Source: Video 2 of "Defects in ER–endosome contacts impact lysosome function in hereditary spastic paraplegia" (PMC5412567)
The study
The authors investigate what spastin, a microtubule-severing ATPase mutated in hereditary spastic paraplegia, does in endosomal tubule dynamics, using cultured cells and a knock-in mouse model.

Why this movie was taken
It compares living mouse embryonic fibroblasts (MEFs) of three genotypes, one per panel, labelled in the frames: left, wild type (WT/WT); middle, heterozygous (WT/N384K); right, homozygous (N384K/N384K). The N384K mutation makes spastin ATPase-defective, so it cannot sever microtubules; it is expressed at physiological levels. The MEFs, immortalised with SV40 large T antigen, stably express GFP-SNX1 (shown in white), a marker of endosomal tubules, at subendogenous levels. Each panel has a white box and an inset at lower right that appears to magnify the boxed area. Spinning-disk microscopy, 400 ms exposure per frame, continuous; the printed clock runs from 0.00 to 59.60 s over 150 frames (about 0.4 s per frame). Scale bar 10 µm.

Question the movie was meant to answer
How do GFP-SNX1 endosomes and their tubules behave over time in each genotype, and does the spastin mutation make any difference?

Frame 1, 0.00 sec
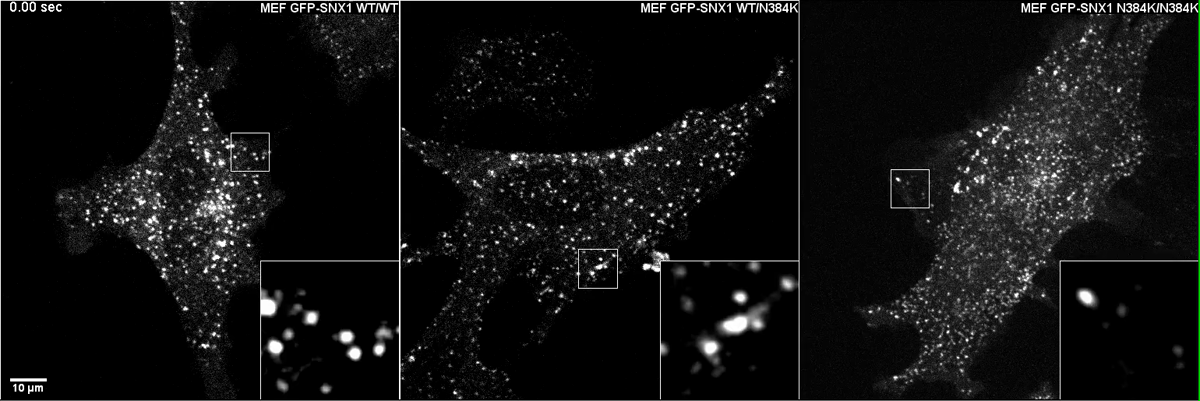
Early endosomes in these fibroblasts sort incoming cargo by drawing recycling receptors into narrow membrane tubules, which then break off as carriers. SNX1 binds endosomal phosphoinositides and uses its BAR domain to sense and stabilise curved membrane, so GFP-SNX1 marks both endosome bodies and tubules. In other work, motors pull these tubules along microtubules, and spastin, recruited to endosomes through the ESCRT-III-associated proteins IST1 and CHMP1B, helps with scission; losing spastin or IST1 leaves more long SNX1 tubules [PMC5179261]. Spastin works as an ATP-driven hexamer, so N384K subunits could also poison wild-type ones, which makes the heterozygote informative. If severing aids fission, mutant tubules should last longer or grow longer before breaking.

At the start, all three cells carry many discrete SNX1 endosomes throughout the cytoplasm. In the wild type, the brightest crowd near the cell centre, and those in the boxed peripheral region are mostly compact and separate. In the heterozygote's boxed region, a large endosome extends a dimmer process toward a neighbouring punctum: probably a tubule, though closely apposed endosomes could look alike. Outside the box, another heterozygous endosome already holds a smooth, straight tubule of roughly 3.5 µm. The homozygote has dense, fine puncta, one bright, slightly elongated endosome in its thin margin, and a group of larger, irregular endosomes where the margin meets the cell body. With one main cell per genotype and no time elapsed, none of these differences can yet be assigned to spastin.

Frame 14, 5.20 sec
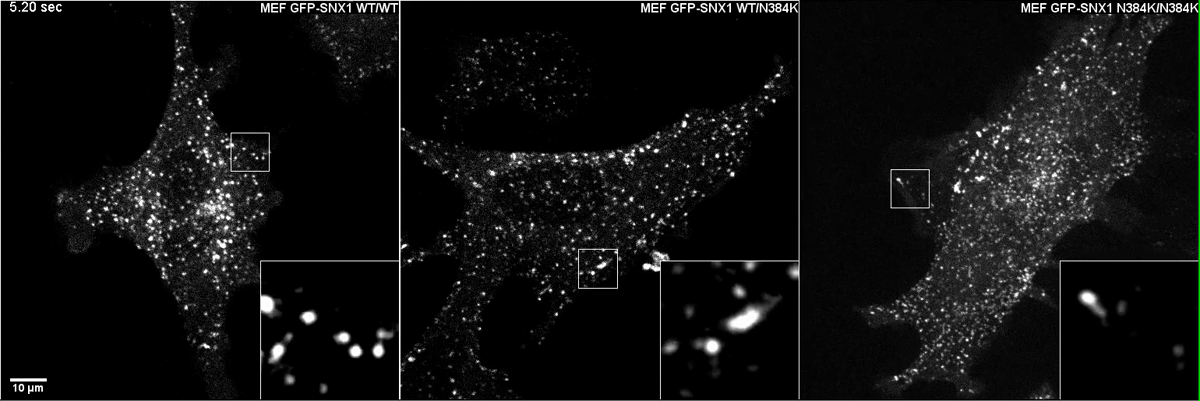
Tubules are held on endosomes in both mutant cells, with no clear scission in the boxed regions. In the heterozygote, the punctum beyond the tip of the dim process moves off within about a second, while the process stays rooted on the large endosome for the full 5 s. This strengthens the tubule reading over mere apposition. A bright lobe beside the endosome also becomes continuous with its body, leaving it longer; this could be fusion, or membrane and SNX1 redistributing into the tubule base.

In the homozygote, the marginal endosome gradually gains a dim tail pointing toward the cell interior while its bright body hardly moves. This probably reflects a motor drawing a SNX1-coated tubule along a microtubule while the body stays anchored.

Wild-type endosomes mostly jiggle in place as compact bodies; one lengthens slightly, by a short tubule or an approaching neighbour. Five seconds of tubule persistence fits delayed fission but does not establish it.

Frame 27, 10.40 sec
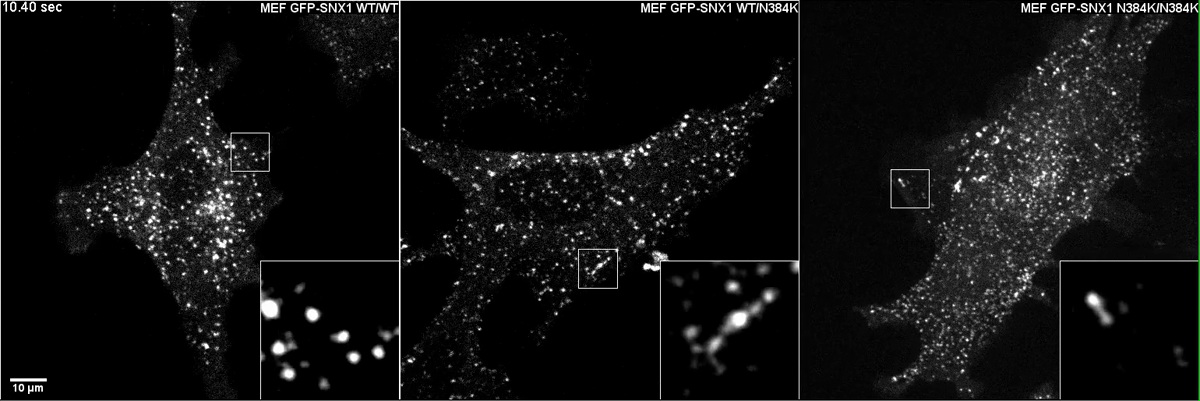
In the heterozygote, the boxed endosome is dividing its membrane into beads along the tubule without visibly letting go. Until about 8 s it is a single elongated body with its dim process. By 8.8 s a bright bead stands apart from the body, and by 10.4 s it has moved roughly a micrometre to the process tip, a dim bridge still joining the two. That speed suggests a motor pulling along a microtubule; because the bead emerges from within the elongated body, it may be a nascent carrier whose neck has narrowed but not been cut. On the opposite side, a neighbouring endosome dims and stretches toward the body until they look linked, by either a second tubule or close apposition.

The homozygote's marginal endosome keeps its tail, which is now brighter with a knob at its end, so SNX1 has probably accumulated there. The body is not fixed: it creeps about half a micrometre inward, behind the tail.

The slightly lengthened wild-type endosome rounds up again by about 7 s, so any tubule there was brief. This fits stalled fission in the mutants, but rests on single examples.

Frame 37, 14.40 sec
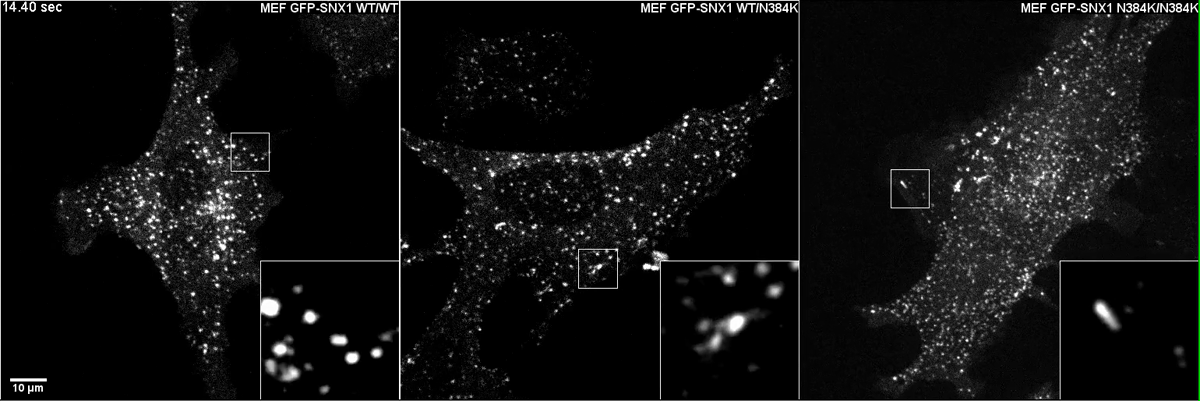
In the heterozygote, the endosome appears to release its bead. The bridge to the tip thins by 11.2 s, and from 11.6 s no SNX1 remains between the bead and a shortened, dim process, while their separation widens from about 3 to nearly 4 µm. If the bead was a nascent carrier, scission can still occur here, so the earlier picture of stalled fission was too strong; a neck too thin or too poor in SNX1 to see remains possible. The freed bead barely travels, while the stump reaches out again by about 12.4 s and then thins and dims by 14.4 s, as if the endosome keeps a tubule-forming site active after losing its tip. The link on the opposite side persists.

The homozygote's marginal endosome still keeps its tubule. Body and knob blend into one more evenly bright rod that has moved almost a micrometre toward the cell interior in 4 s, so SNX1 has probably spread along it while the whole organelle yielded to the pull.

In the wild type, endosomes stay compact; dim neighbours gather beside one without a clear tubule.

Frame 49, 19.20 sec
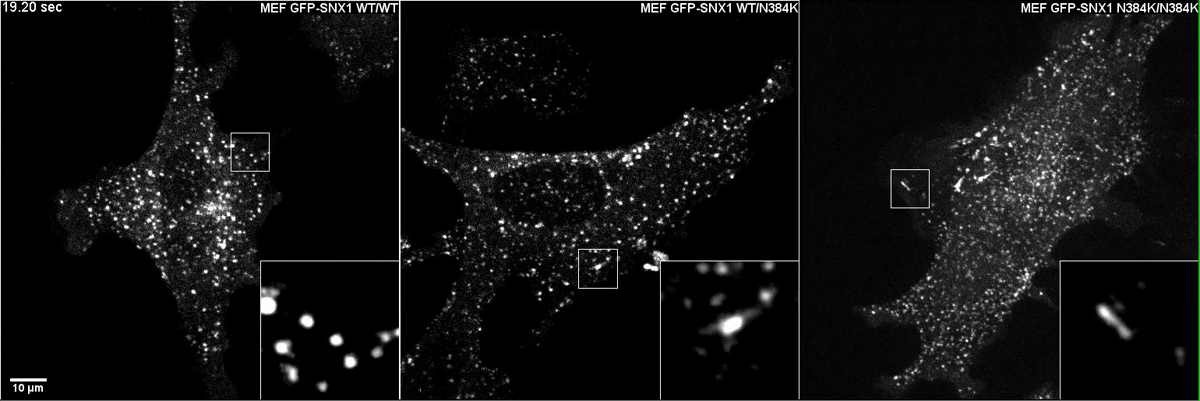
Away from its box, the heterozygote seems to sever a long-held tubule. The straight tubule present since the start stays roughly 3.5 µm long until about 15.6 s, swings its free tip onto a neighbouring punctum by 16.4 s, thins in the middle by 18.4 s, and by 19.2 s is gone, leaving two compact endosomes, one with a short stub. Scission of the bridge explains this best, though SNX1 could also have drained to both ends.

The heterozygote's boxed endosome gathers neighbouring SNX1 membrane while keeping its tubule. Lobes on the far side draw in by about 16.8 s and merge into one long body by 18.4 s, consistent with fusion or retraction of a second tubule; overlap cannot be excluded. The stump extends again from about 16 s and by 18 s touches the bead released earlier, joined by a dim bridge. The bead has therefore either refused or never lost a very thin neck.

The homozygote's marginal endosome lengthens from roughly 2.6 to 3.3 µm and becomes thinner, still unbroken. Where the margin meets the cell body, a bright endosome draws out a thin tubule toward the interior, and a large one stretches along the cell edge from a fixed base.

The wild-type cluster disperses by about 16 s into compact puncta, favouring chance proximity over a tubule.

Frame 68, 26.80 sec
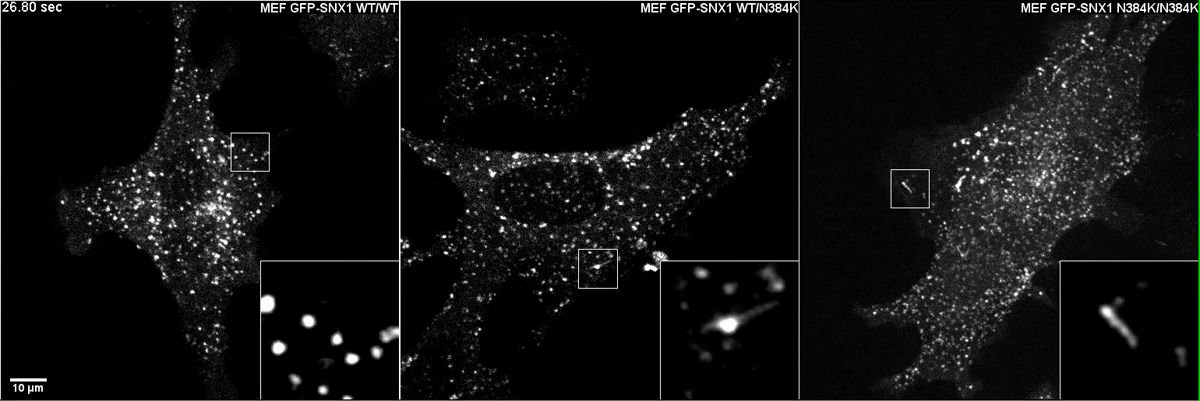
In the heterozygote, the boxed endosome loses its bead a second time, shortens its tubule and then draws out a longer one. The dim bridge to the bead lasts to about 21 s and is gone by 21.6 s, as the bead moves off to about 5 µm. By about 23 s the body is compact with only a short, dim process. From about 24 s the process regrows, reaching roughly 4 µm by 26.8 s. Growth of about 2 µm in 3 s fits a motor pulling along a microtubule. The tubule now passes beside the bead as a continuous, thin extension, which argues against mere apposition. This site recycles through retraction and regrowth, so one tubule is not simply persisting uncut.

The homozygote's marginal endosome keeps its tubule throughout and lengthens slightly, to almost 4 µm, still without scission. Nor is it alone: near the cell body the large endosome is now about 5 µm long, its neighbour's inward tubule reached about 5 µm around 20 s and remains as a dimmer thread, and by 26 s a third endosome has begun to extend a thin process.

Wild-type endosomes do show dim projections or neighbours: two bright bodies carry them, but both are round by about 26 s. Retraction, scission or separation could each explain that.

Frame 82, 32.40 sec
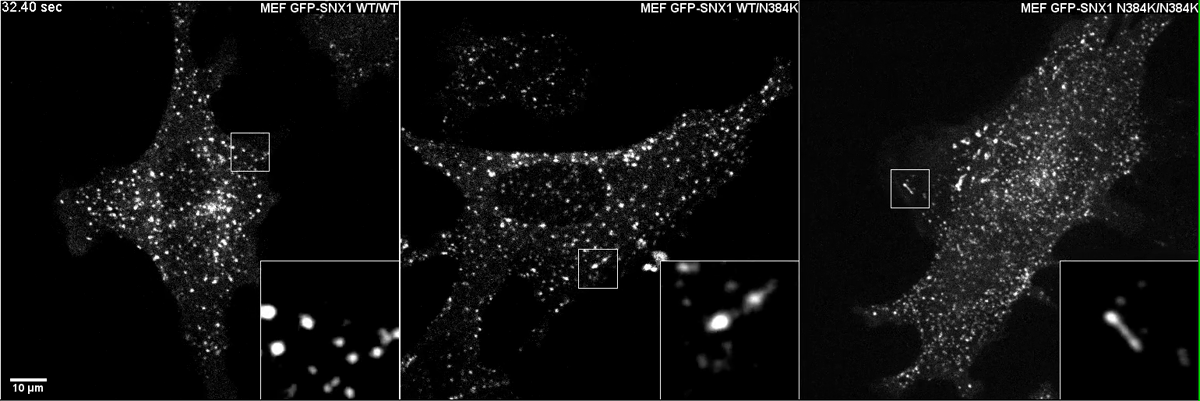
In the heterozygote, the boxed endosome's tubule rejoins the bead it shed earlier. The bead has stayed in view since it first came off, wandering up to about 5 µm away, and now moves back: the tubule broadens toward its tip from about 27.6 s, the bead touches it by 29.6 s, sits in line with it by 30.4 s, and by 32.4 s carries a tail of its own, with a faint bridge to the body about 3 µm away. Fusion of a released carrier back onto the tubule could explain this; so could a thread too thin to see, or two membranes sharing a microtubule. In other cells, SNX-BAR carriers also undergo repeated fission and fusion as they travel [PMC2714578], so release here is not necessarily productive.

The homozygote's endosome still holds its roughly 4 µm tubule, now thinner between a bright body and an inner knob, yet unbroken. Near the cell body the third endosome has drawn its thin process out to about 5 µm.

In the wild type, a few puncta in a row at the box edge blur into one short elongated profile several times around 30 s and separate again, so any tubule there was brief.

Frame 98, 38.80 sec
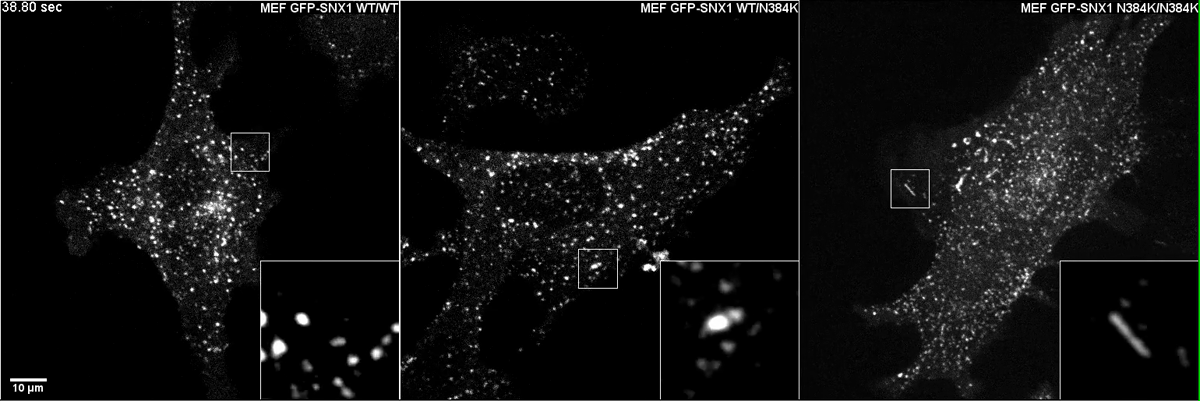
In the heterozygote, the boxed endosome probably stays connected to its outer bead and then reels it back in. The dim bridge brightens into a continuous process at 33.6 s, fades until the bead looks almost separate by 36.8 s, and is visible again at 37.2 s. By 38.8 s the bead's former position is empty and a bright lobe sits against the body, after an inward move of roughly 1.5 µm in about a second. Loss of outward motor tension or inward transport could explain this, though a detached bead being recaptured would look similar. The faint bridge at 32.4 s was therefore not good evidence of scission. Membrane shed from this endosome has now returned to it.

The homozygote's marginal endosome still holds its roughly 4 µm tubule. Its bright body fades into a more uniform rod by 38.8 s, suggesting that SNX1 membrane has spread from body into tubule without a visible break. Near the cell body, the third endosome's tubule reaches about 6 µm and arches, while its two neighbours keep theirs, so long-lived tubules here are not confined to the boxed example.

Wild-type endosomes rearrange locally as compact puncta, with no sustained tubule in the box.

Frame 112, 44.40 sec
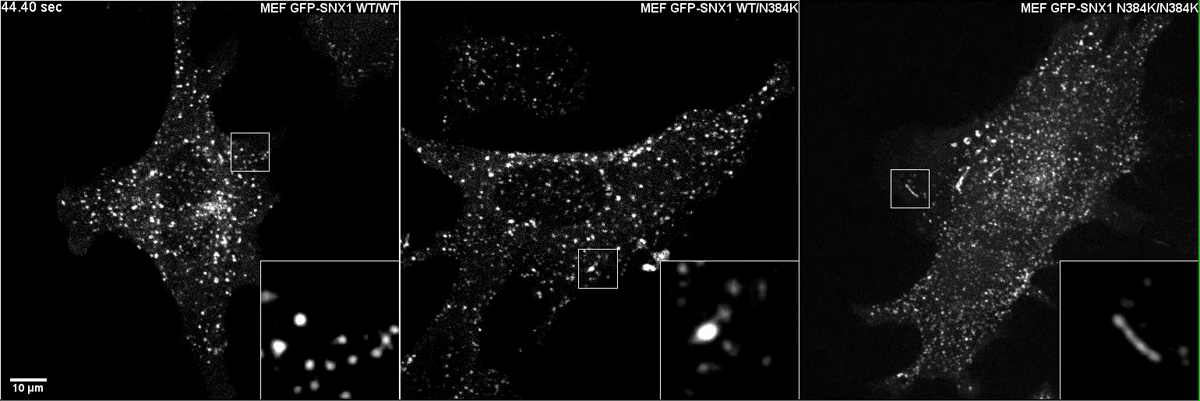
In the heterozygote, the boxed endosome takes the recovered lobe back into its body, then sends membrane out again from the same side. The bright lobe blends with the body by 40.8 s, which fits the retraction proposed earlier, although close overlap would look similar. From 41.6 s a dimmer process emerges, and by 44.4 s it has become a bead about 2 µm from a rounder body, joined by a narrow neck. SNX1 membrane has probably moved into the tip while the neck thinned, but nothing shows scission. The repeated cycle suggests a persistent tubule-forming site where pull and retraction alternate.

The homozygote's marginal endosome stays unbroken and stretches to about 4.6 µm, with its trailing outer end still drifting inward. It changes from a straight rod to a gentle curve, perhaps following a bent microtubule or bending as tension eases. Near the cell body, the large endosome narrows into a thin extension that meets another punctum by about 43 s, giving a profile of roughly 7 µm from a base that has not moved. A second endosome keeps a straight tubule of about 4 µm, and the arched one dims.

Wild-type endosomes in the box shift as compact puncta without a sustained tubule.

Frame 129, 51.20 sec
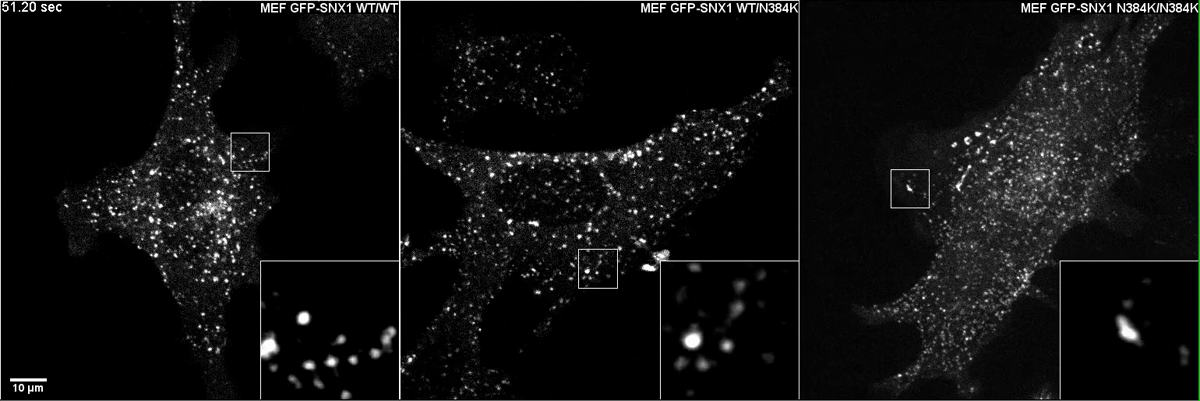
In the homozygote, the marginal endosome abruptly shortens its tubule, and it appears to retract it rather than cut it. It keeps lengthening to almost 5 µm by 48.8 s, then its inner end draws back about 2.5 µm within roughly 2 s, leaving a brighter body about 2.4 µm long at the outer end. The membrane's total SNX1 signal is not lost and no new fragment lies where the tip had been, so SNX1 membrane probably flowed home after motor tension was lost. Tilting out of focus is less likely. The tubule therefore lasted over 40 s without visible scission, while the whole structure travelled almost 4 µm inward.

In the heterozygote, the boxed endosome briefly grows a dim process on its opposite side, lost as a connected process by about 49 s. The bead formed by 44.4 s pulls clear: the neck fades from 48.4 s, no SNX1 joins the two from 49.2 s, and body and bead then move apart by about a micrometre each, ending about 4 µm apart. Recoil on both sides makes scission plausible here, but faint bridges have reappeared before.

Wild-type endosomes in the box remain compact.

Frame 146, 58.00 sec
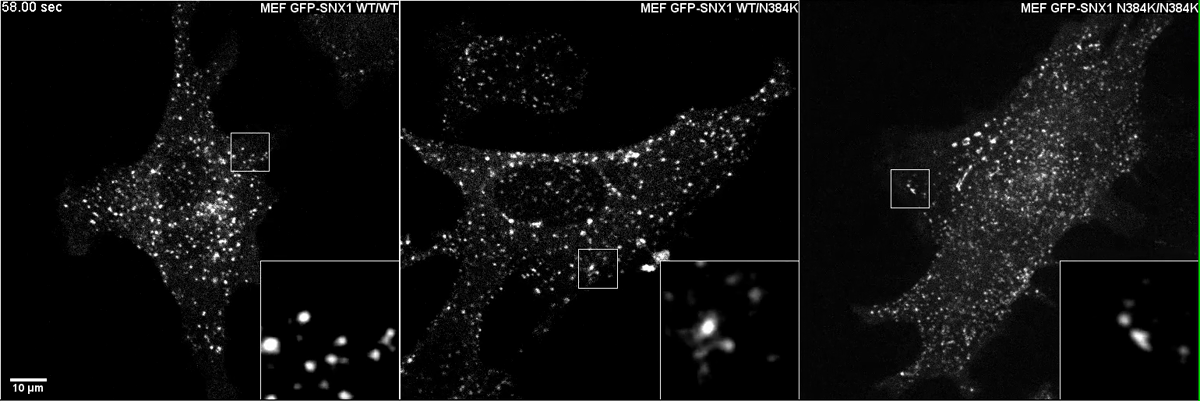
The homozygote's marginal endosome now appears to be dividing. After shortening it settles as a rod about 3 µm long with most of its SNX1 toward the inner end. A dip between the two parts comes and goes from about 54 s, becomes a clear neck at 56.4 s, and deepens until at 57.6–58.0 s almost nothing joins a small round outer body, with about a fifth of the signal, to the larger inner piece. A constricting neck approaching scission would explain this, so fission may be delayed rather than abolished. SNX1 thinning along an intact neck would look the same, since bridges have faded and returned before. Near the cell body, the long fixed-base profile and the 4 µm tubule persist, whereas the formerly arched tubule has shortened away by about 56 s.

In the heterozygote, no bridge back to the outer bead is visible after it pulled away, which modestly strengthens scission. The boxed endosome elongates and gathers dim membrane on its opposite side. By 58.0 s this reaches a nearby punctum, either as a new tubule or by close contact.

Wild-type endosomes in the box stay largely compact; paired profiles at its edge elongate briefly, then resolve into puncta.

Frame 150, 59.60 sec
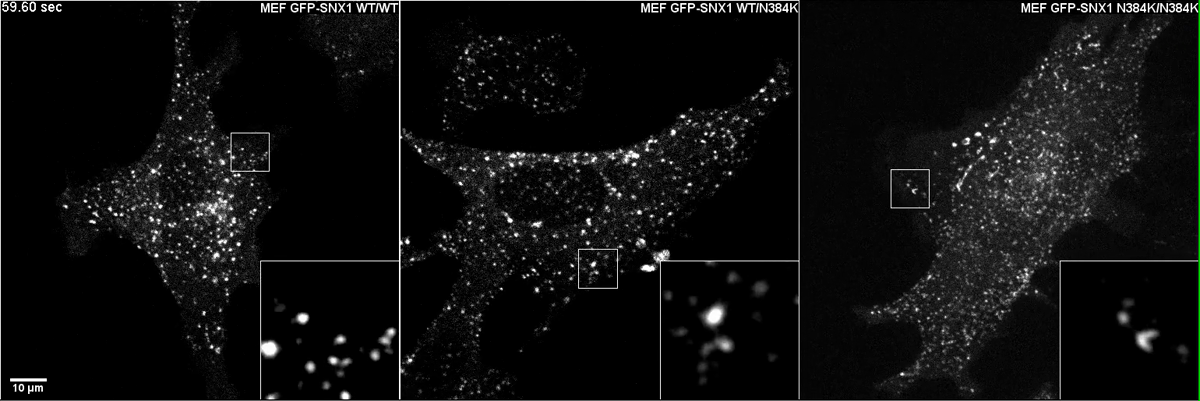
In the homozygote, the marginal endosome now looks split into two, which strengthens the case for scission. From 58.4 s no SNX1 is detectable between the round outer body and the inner piece, their centres move apart from about 1.9 to 2.35 µm, and the inner piece bends into a short hook by about 58.8 s. Such separation and independent reshaping would be easier once the neck is cut, although an SNX1-poor bridge remains possible and the recording ends before the pieces travel far.

In the heterozygote, the boxed endosome draws in its dim edges and rounds up, leaving the neighbouring punctum with its own short tail and at most a faint thread between them. The contact at 58.0 s was therefore more likely close apposition than a new tubule.

Wild-type endosomes in the box stay compact to the end. Across the minute, the mutant cells held tubules for longer, the homozygote at several endosomes, consistent with severing-competent spastin promoting timely fission. One cell per genotype cannot establish this; many cells must be measured.

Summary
Endosomes sort recycling cargo into SNX1-coated tubules, which motors probably draw along microtubules until scission releases them. Wild-type endosomes in the boxed region stayed mostly compact for the minute, and their short projections (about 5 and 30 s) resolved within seconds. In the heterozygote, the boxed endosome repeatedly extended membrane from the same side: it put out a bead by 8.8 s, lost its bridge to it at 11.6 s, regained it at 18–21 s, lost it again, rejoined the same bead at about 30 s on a regrown 4 µm tubule, and reeled it in by 38.8 s. It then sent out another, which pulled clear from 49.2 s. Outside the box, a second heterozygous tubule of about 3.5 µm lasted some 18 s before apparently breaking by 19.2 s. In the homozygote, a marginal endosome grew a tail by 5 s and stretched to almost 5 µm by 48.8 s while the whole structure travelled almost 4 µm inward. It then retracted to about half that length and appeared as two separating pieces from 57.6 s. At least three other homozygous endosomes, near the cell body, held tubules or long profiles of about 4–7 µm for 25 s or more. Most endosomes in all three cells remained punctate.

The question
Partly. The boxed wild-type endosomes make only brief projections (compact at 0.00, 14.40, 32.40 and 44.40 s), and elsewhere in that cell the longest-lasting elongated profiles look like rows or clumps of puncta rather than smooth tubules. The homozygote holds the boxed tubule for over 40 s (14.40, 32.40, 44.40 s) before apparent division (59.60 s), and others besides. The heterozygote is intermediate in kind: it makes long tubules, but they cycle and probably sometimes break. This fits a need for spastin's ATPase in timely fission, with delay rather than complete block, and agrees with the longer SNX1 tubules reported after spastin depletion [PMC5179261]. It does not establish that, because each genotype is represented by one main cell, and the cells differ in crowding and background. Nor does the movie show microtubule severing or identify how spastin acts. Tubule lengths and lifetimes across many cells are needed.

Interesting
First, the heterozygote's endosome regrows processes from the same side and recovers the bead it had shed. Either released carriers fuse back or a neck too poor in SNX1 to see never broke. I am fairly confident that it is the same bead, less of the cause. Imaging SNX1 with microtubules, a cargo receptor and a retromer or WASH marker would separate these.

Second, the homozygote's bright body fades into an evenly labelled rod (38.8–44.4 s), then brightens on shortening, with little change in total signal. The endosome may be converting body membrane into tubule, with SNX1 flowing along it. I am fairly sure of the redistribution, but not whether membrane or only SNX1 moves. A second membrane marker and photobleaching one end would test this.

Third, the homozygote's marginal tubule leads inward and drags its outer end after it, whereas the long profile at the edge of the cell body grows from a base that stays put. Dynein pull against different degrees of anchoring could explain both. This is tentative, and weakening dynein–dynactin also lengthens SNX1 tubules [PMC2714578], so pull may help to cut them. Map tubules against microtubule polarity and inhibit dynein acutely.

